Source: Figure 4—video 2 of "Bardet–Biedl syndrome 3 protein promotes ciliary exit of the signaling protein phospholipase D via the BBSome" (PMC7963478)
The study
The authors use the green alga Chlamydomonas reinhardtii to ask how BBS3, an Arf-like GTPase, and the BBSome, a protein complex that acts as a cargo adaptor for motor-driven intraflagellar transport (IFT), reach and behave in cilia, and what they do for the signalling protein phospholipase D. They combine biochemistry on isolated cilia with live imaging.

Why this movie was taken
It is part of a test of whether the nucleotide state of BBS3 affects its behaviour in cilia. The cells are wild-type strain CC-125 expressing BBS3(A73L) tagged with YFP; the A73L change is used as a GTP-locked form. A companion movie shows normal BBS3::YFP. The grey signal is YFP fluorescence, filmed by TIRF microscopy with a 100x objective. Single panel, with black side bars. Recorded at about 15 frames per second and played in real time; no clock or scale bar is visible in the frames supplied.

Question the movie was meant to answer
Where is the tagged GTP-locked BBS3 in the cilia, and does it move along them, and if so how?

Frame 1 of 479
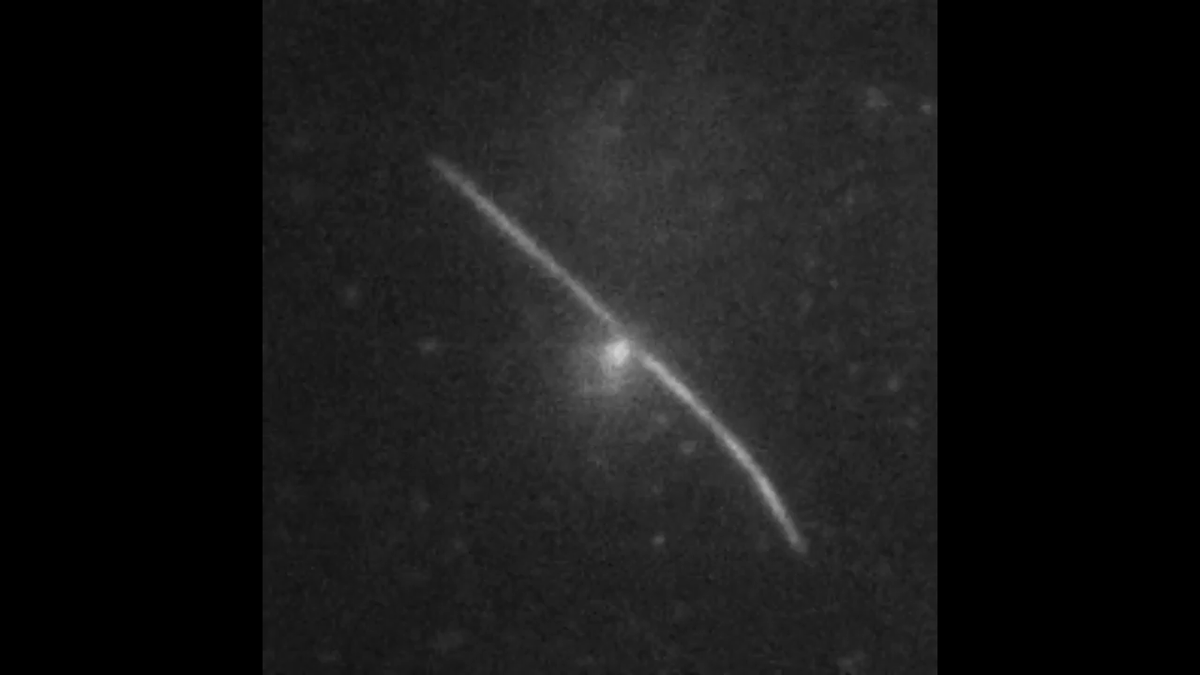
A Chlamydomonas cell has its two cilia lying against the coverslip, extending in roughly opposite directions from the cell's anterior end. Each cilium is a microtubule axoneme wrapped in membrane. In work on this alga, kinesin-2 carries IFT trains toward the tip and dynein-1b brings them back; BBSomes ride these trains and couple certain membrane proteins to them for removal. BBS3 is an Arf-like GTPase, and in other systems its GTP-bound form binds membrane and recruits the BBSome. The A73L mutant asks whether locking that state lets BBS3 occupy cilia, and whether it then rides trains, diffuses or stays put.

At this moment BBS3(A73L)::YFP fills both cilia from near the base to the tip, as a nearly continuous signal without obvious separate train-like spots or a tip cap. That suggests a spread-out population, probably membrane-associated, though this frame cannot separate membrane from lumen. A concentrated pool sits where the cilia converge, probably around the basal bodies, with hazier cell-body fluorescence beside it. The fainter stretches near the convergence may be cilium lifting out of the thin TIRF layer, so they do not show depletion. One frame cannot reveal movement: diffusion would keep the signal diffuse, whereas IFT should yield steadily travelling spots.

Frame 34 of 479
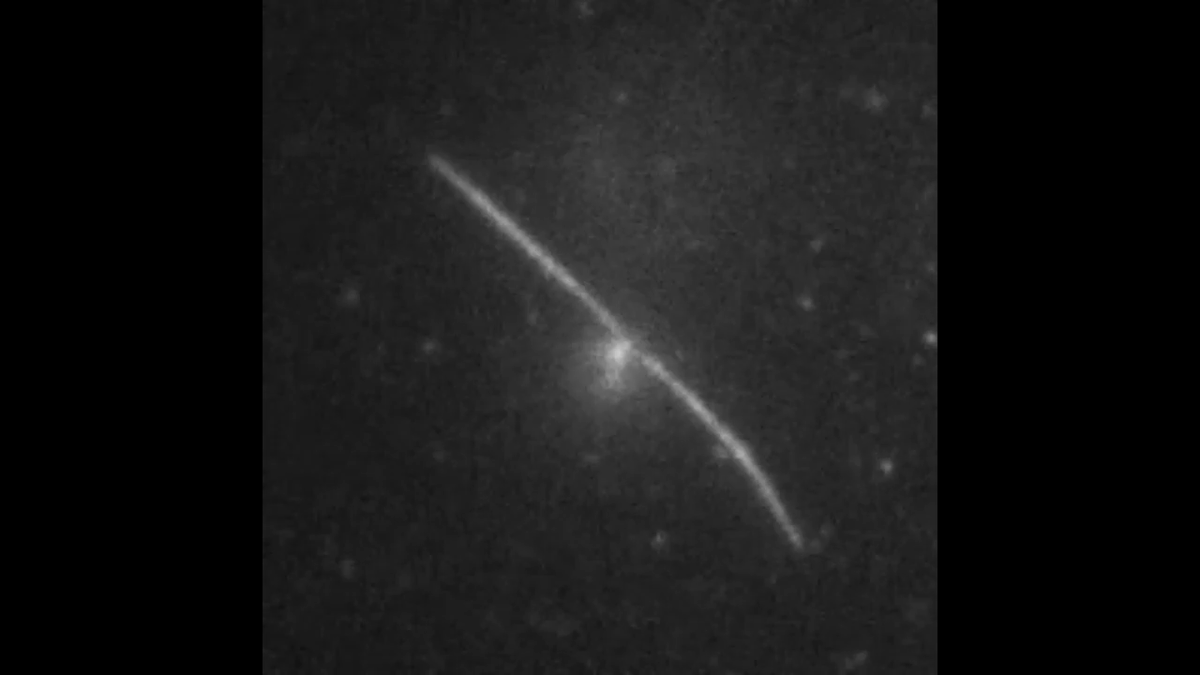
Over about 1.1 seconds (each image is held for two frames, at 15 images per second), BBS3(A73L)::YFP keeps both cilia filled from near the base to the tip. The pool neither drains toward the cell body nor collects at a tip. In other work on this alga, BBSomes ride IFT at about 2 µm/s outward and 3 µm/s inward [PMC5703605], so a train could cross roughly a fifth to a third of a cilium in this time. No bright patch makes such a steady run here.

Instead, small enhancements flash along the cilia, one just before the bend of the curved cilium, and most are gone in the next image, about 0.07 s later. This fits GTP-locked BBS3 spreading mainly by diffusion, probably on the membrane, with passing local crowding and camera noise on top. However, a uniform pool can look the same whether its molecules diffuse or are bound in place, and faint train-bound cargo could be hidden beneath it.

The faint speck beside that bend lies off the ciliary axis and is not evidence of IFT. The basal pool persists, so the cell keeps a reservoir near the ciliary entrance, though exchange with the cilia is not resolved.

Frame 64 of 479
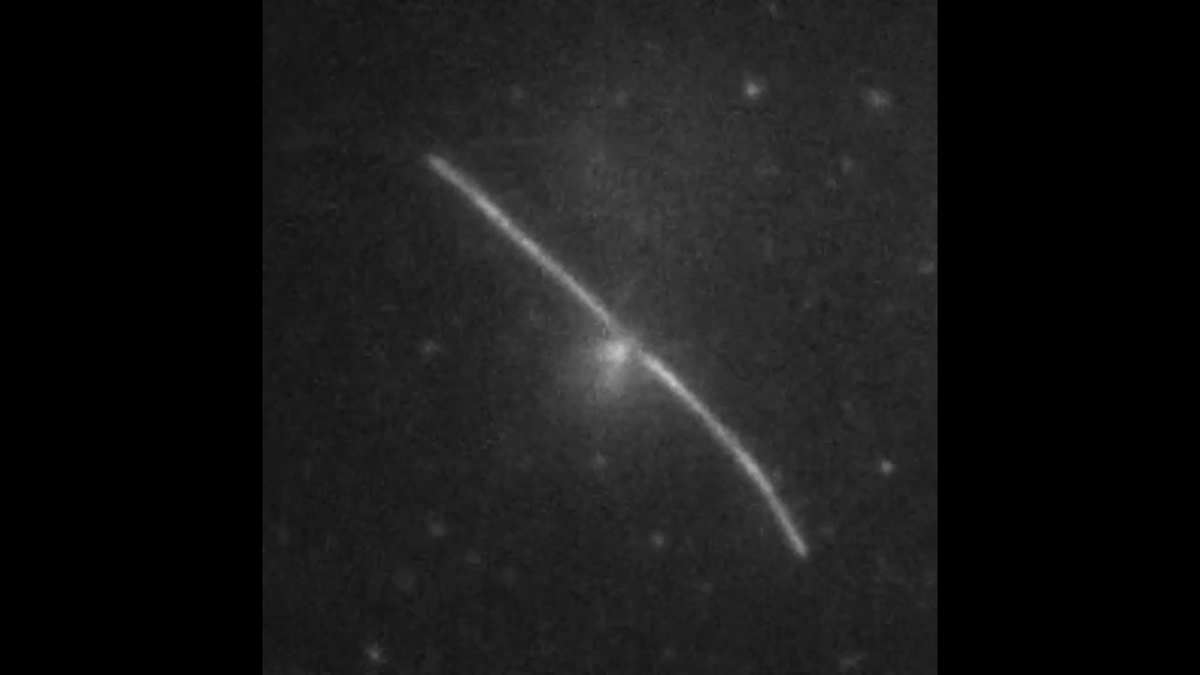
GTP-locked BBS3 stays spread along both cilia over this second, and its brightness varies locally without net movement of the pool. The middle of the straighter cilium ends brighter than in the previous second, by roughly a sixth. On the curved cilium, short patches flash at or just beyond the bend, several of them within the last half second and within about half a micrometre of one another. A train would have moved 1 to 1.5 µm in that half second, and no patch can be followed on a steady path, so carriage on trains is unlikely to dominate here, though sparse train-bound molecules could be hidden in the diffuse signal.

These flashes are probably chance crowding of diffusing, membrane-associated molecules, with small changes in closeness to the glass. The curved cilium keeps its shape: its axis shifts by less than about 0.05 µm, so flexing in the plane does not explain the changes.

The pool at the ciliary bases persists with no clear gain or loss, and neither tip accumulates BBS3(A73L)::YFP lastingly.

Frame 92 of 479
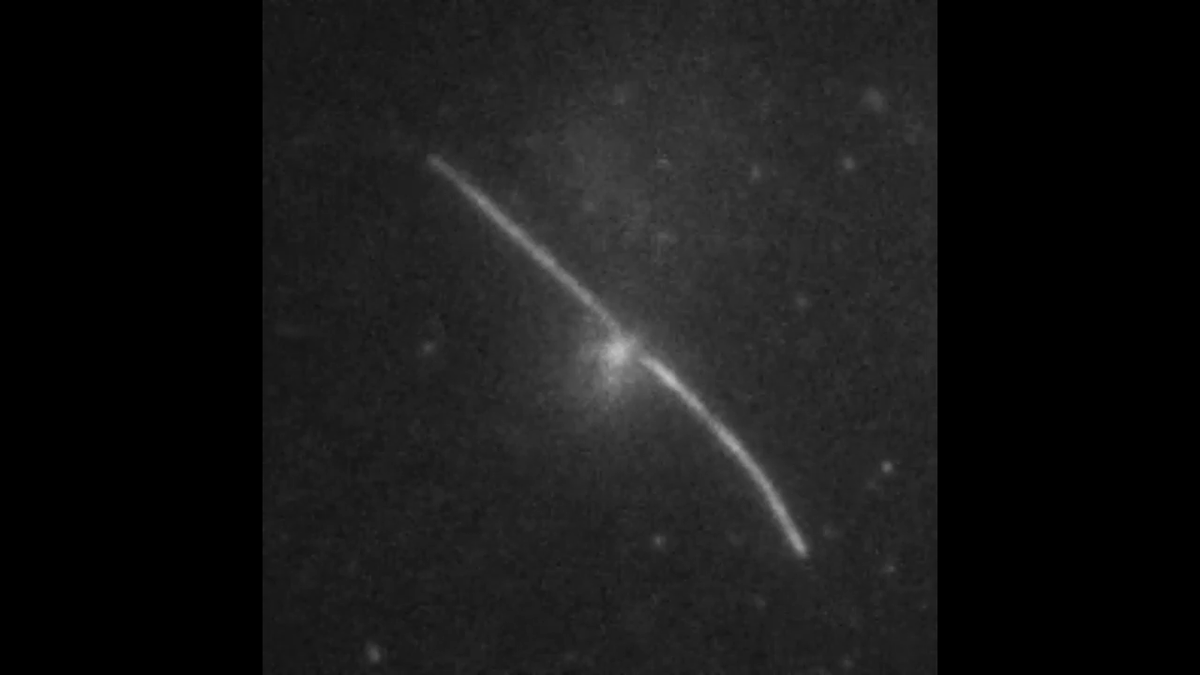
GTP-locked BBS3 still occupies both cilia along their length, but the two no longer look equally bright. The straighter cilium becomes modestly fainter over this 0.9-second interval, by about a tenth overall, mainly in its outer part, while the curved one keeps its signal, including a bright stretch near its base. If BBS3(A73L)::YFP were leaving on retrograde IFT, I would expect patches running toward the base, and none can be followed. Photobleaching should dim both cilia if they are similarly illuminated. A slight lift of one cilium out of the thin TIRF layer is therefore more likely, though a small real loss cannot be excluded.

The basal pool shows no matching gain of note, and neither tip fills lastingly. Both tips hold position, so the cell is not visibly gliding along the glass. Local brightness along the curved cilium still shifts without a clear direction, which remains compatible with mostly diffusive BBS3, but does not prove it.

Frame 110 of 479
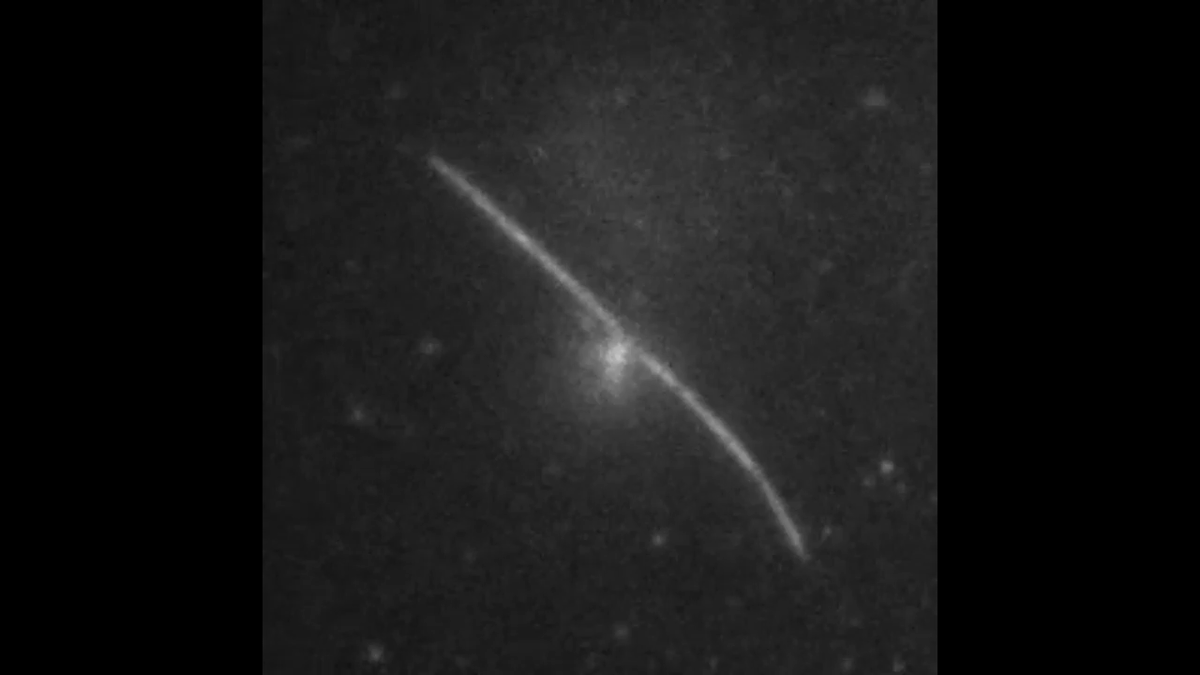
GTP-locked BBS3 stays distributed along both cilia during this 0.6-second interval, while the curved cilium dims and the straighter one does not. The loss is clearest over the inner third of the curved cilium, about 3 µm if it is a normal 11 µm long, where the signal falls by about a quarter within some 0.13 s near the end; its outer part dims too. An IFT train would cover only 0.3 to 0.4 µm in that time, and membrane diffusion would be no faster, so neither could empty so long a stretch. A small lift from the glass is the likelier cause. It must be mainly vertical, because the cilium's outline does not visibly change.

Brief patches flash on the straighter cilium at different positions, without a path. The basal pool shows no rise to match the dimming, so the missing signal has not visibly gone back to the base. Neither tip fills, and the pattern still favours mainly diffusive BBS3(A73L)::YFP, with rare train-bound molecules not excluded.

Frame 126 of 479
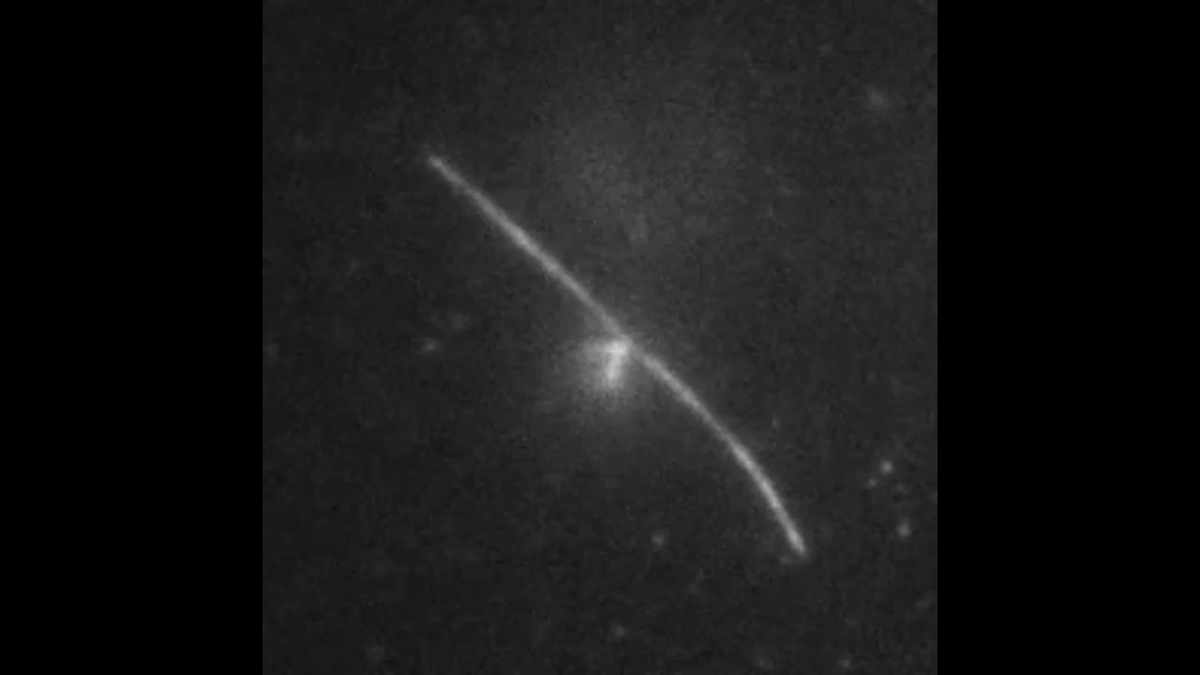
GTP-locked BBS3 remains spread along both cilia over this half second, and the clearest change is at the ciliary bases. There the pool of BBS3(A73L)::YFP turns from a compact patch with a hazy extension into a hooked shape, with one arm reaching back into the cell body and a fainter one to the side. The change is sudden: little happens for the first 0.3 s, then the arm into the cell body brightens by about a quarter within roughly 0.2 s.

Neither cilium shows a matching drop in those 0.2 s, so BBS3 has not visibly flowed back from them. The inner part of the curved cilium had dimmed just before and stays dim, which suggests that the cell's anterior end rocked, lifting that cilium's base and bringing a basal-body-associated or nearby membrane pool into the TIRF layer. Local recruitment of BBS3 is possible, but the marker alone cannot identify the structure.

The outer part of the curved cilium partly recovers its brightness, supporting the view that its dimming was not loss of BBS3. No patch on either cilium persists or travels.

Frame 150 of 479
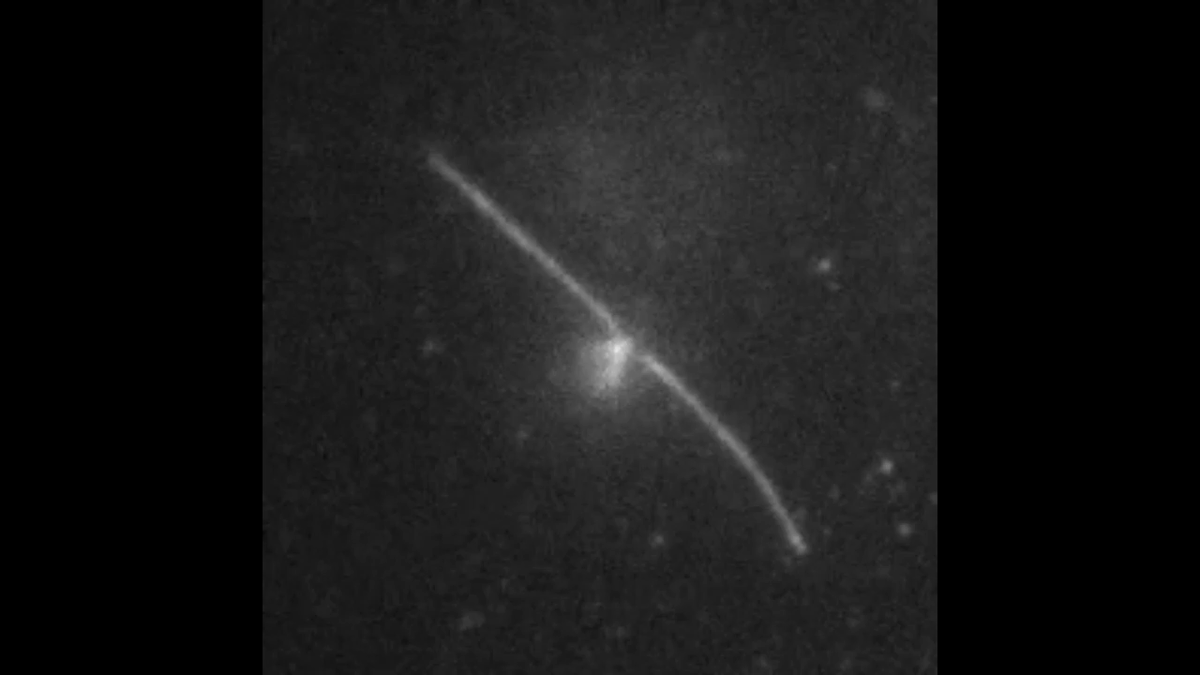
GTP-locked BBS3 stays spread along both cilia over this 0.8 seconds, with no net shift toward base or tip. Both cilia end slightly fainter, by roughly a tenth, with the outer part of the curved one losing most. The inner part of that cilium brightens for about 0.3 s and then dims again. A stretch that gains and loses signal so briefly, without a patch leaving it in either direction, is probably moving against the glass, though fast local exchange of BBS3 could contribute.

The few compact patches of BBS3(A73L)::YFP appear at scattered positions and are each gone by the next image, so none marks a train or a lasting tether.

At the ciliary bases the hooked pool persists: the arm into the cell body keeps its brightness and the side arm remains, with a softer outline. The pool therefore did not merely flash into view. The cell apex has probably settled in a slightly different position in the TIRF layer, although BBS3 newly held at the base would look the same. Neither cilium gains a matching pulse; slow exchange between this pool and the cilia remains possible.

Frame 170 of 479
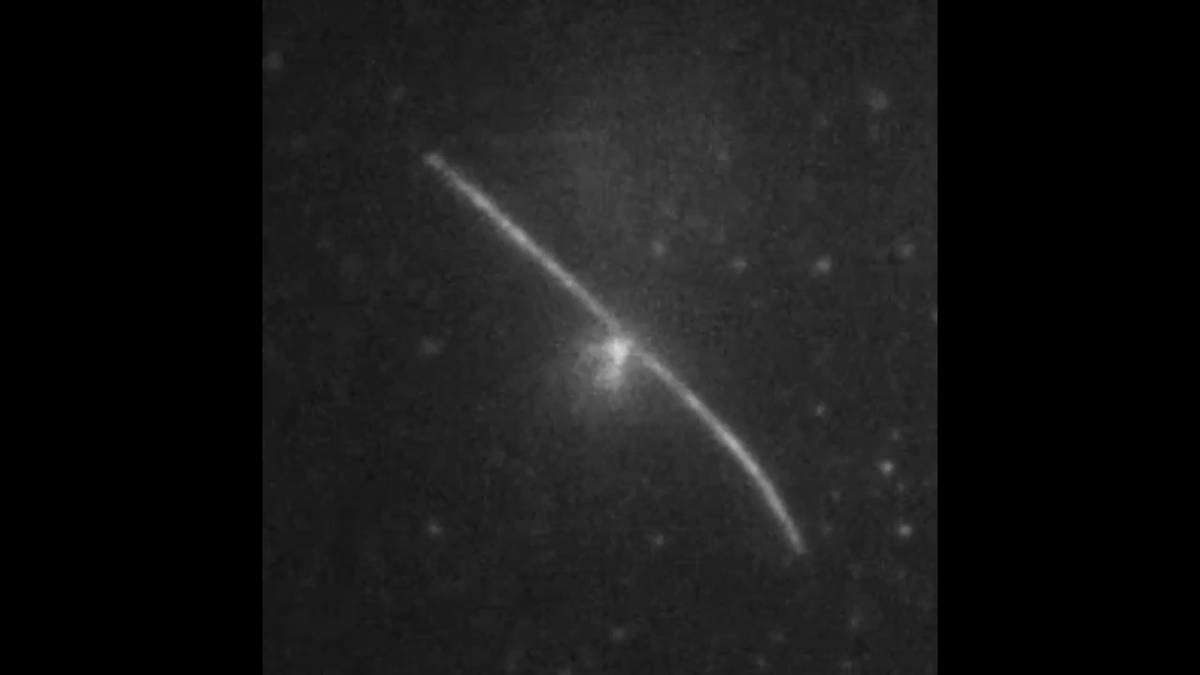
GTP-locked BBS3 remains spread along both cilia over these 0.7 seconds, with no net transfer toward base or tip. Both cilia brighten by about an eighth, the curved one mostly along its middle, so the slight fading before was probably altered contact with the glass rather than bleaching, which would not reverse this quickly without fresh BBS3 arriving. Fresh arrival is unlikely: neither cilium shows a front of brightness moving out from its base, and the basal pool does not fall to match.

Midway along the straighter cilium, two brief enhancements appear at nearly the same place about 0.2 s apart, when a typical IFT train would have moved about 0.4 to 0.6 µm. Two flashes are too few to tell brief tethering of BBS3(A73L)::YFP from chance crowding. The curved cilium's tip brightens only momentarily, so BBS3 is not accumulating there.

The basal pool keeps its arm into the cell body, and the side arm becomes slightly crisper without a matching change in the cilia.

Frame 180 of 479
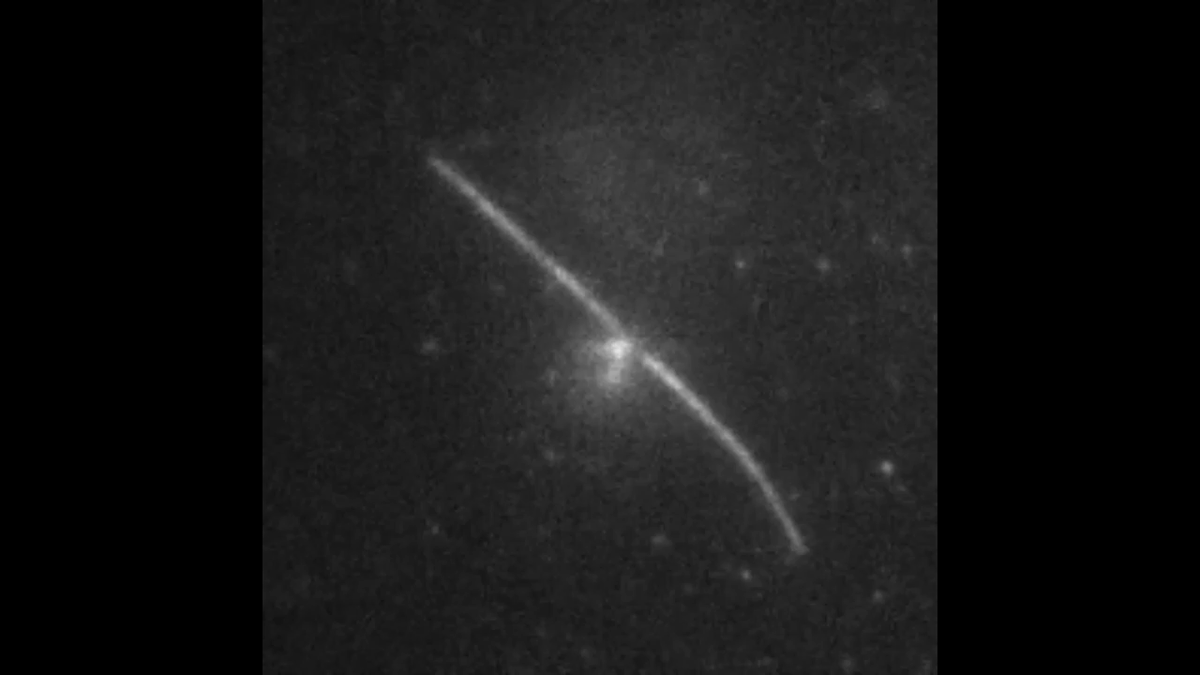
GTP-locked BBS3 stays spread along both cilia over this interval of about 0.3 s, with no net shift toward base or tip. The last image brings the clearest change: the inner third of the curved cilium brightens by about a fifth between one image and the next, while its outer part stays the same or looks slightly fainter. If this cilium has a normal length of about 11 µm, the brightened stretch is up to 3 µm long. An IFT train would cover only 0.1 to 0.2 µm in that 0.07 s, and membrane diffusion would be no faster, so a fresh load of BBS3 could not have filled it. That part of the cilium probably came closer to the glass; the movement would be mainly vertical, since the outline holds still.

A small patch about a third of the way along the straighter cilium also appears at the end, too late to judge whether it moves. The basal pool keeps its arm into the cell body and a short side arm, without visibly draining, so nothing suggests a burst of entry from it.

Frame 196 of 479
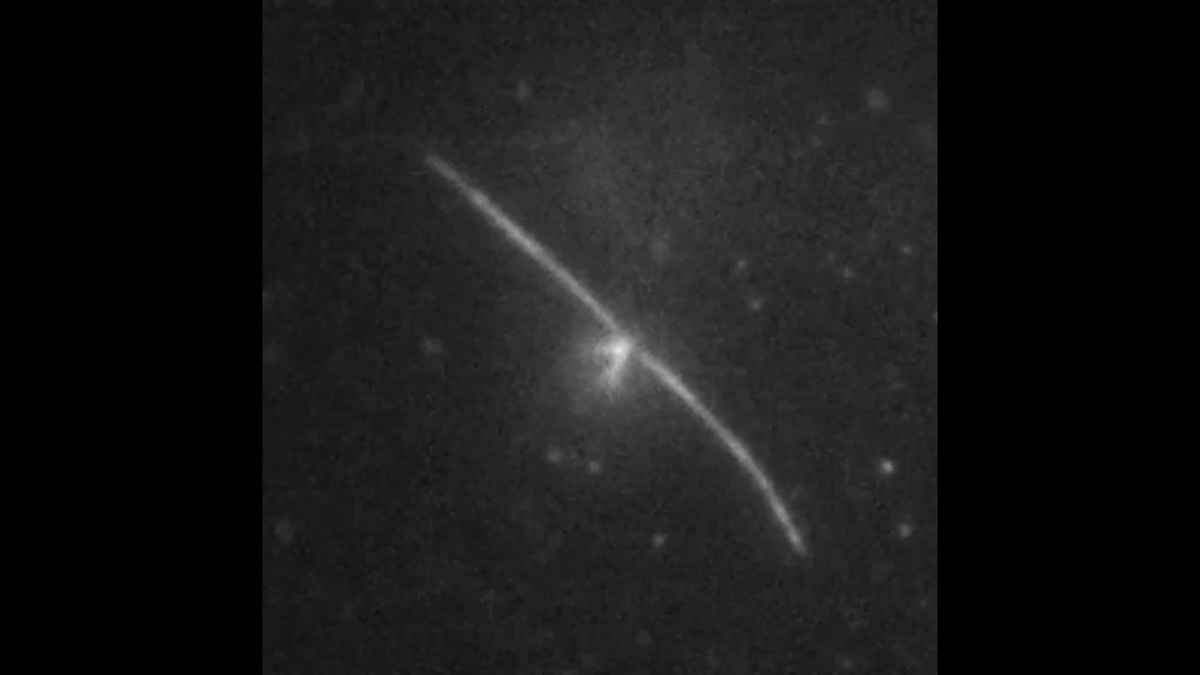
GTP-locked BBS3 remains spread along both cilia over this half second, and the bright stretches left from the last note disperse instead of travelling. On the straighter cilium, the patch a third of the way out is gone in the next image, when another appears about 3.5 µm nearer the tip, assuming a normal-length cilium, and a third shows farther out in the image after that. If these were one moving load it would need tens of micrometres per second, at least ten times IFT speed, so they are probably separate fluctuations in a diffusing BBS3(A73L)::YFP pool.

The bright stretch near the base of the curved cilium peaks early and falls back within about 0.2 s, without a followable patch running outward. That supports the reading that closer contact with the glass, not a fresh load entering, had brightened it. This cilium's tip brightens once and evens out at once, so BBS3 is not accumulating there.

The basal pool keeps its arm into the cell body and a clear side arm, without a matching change in the cilia.

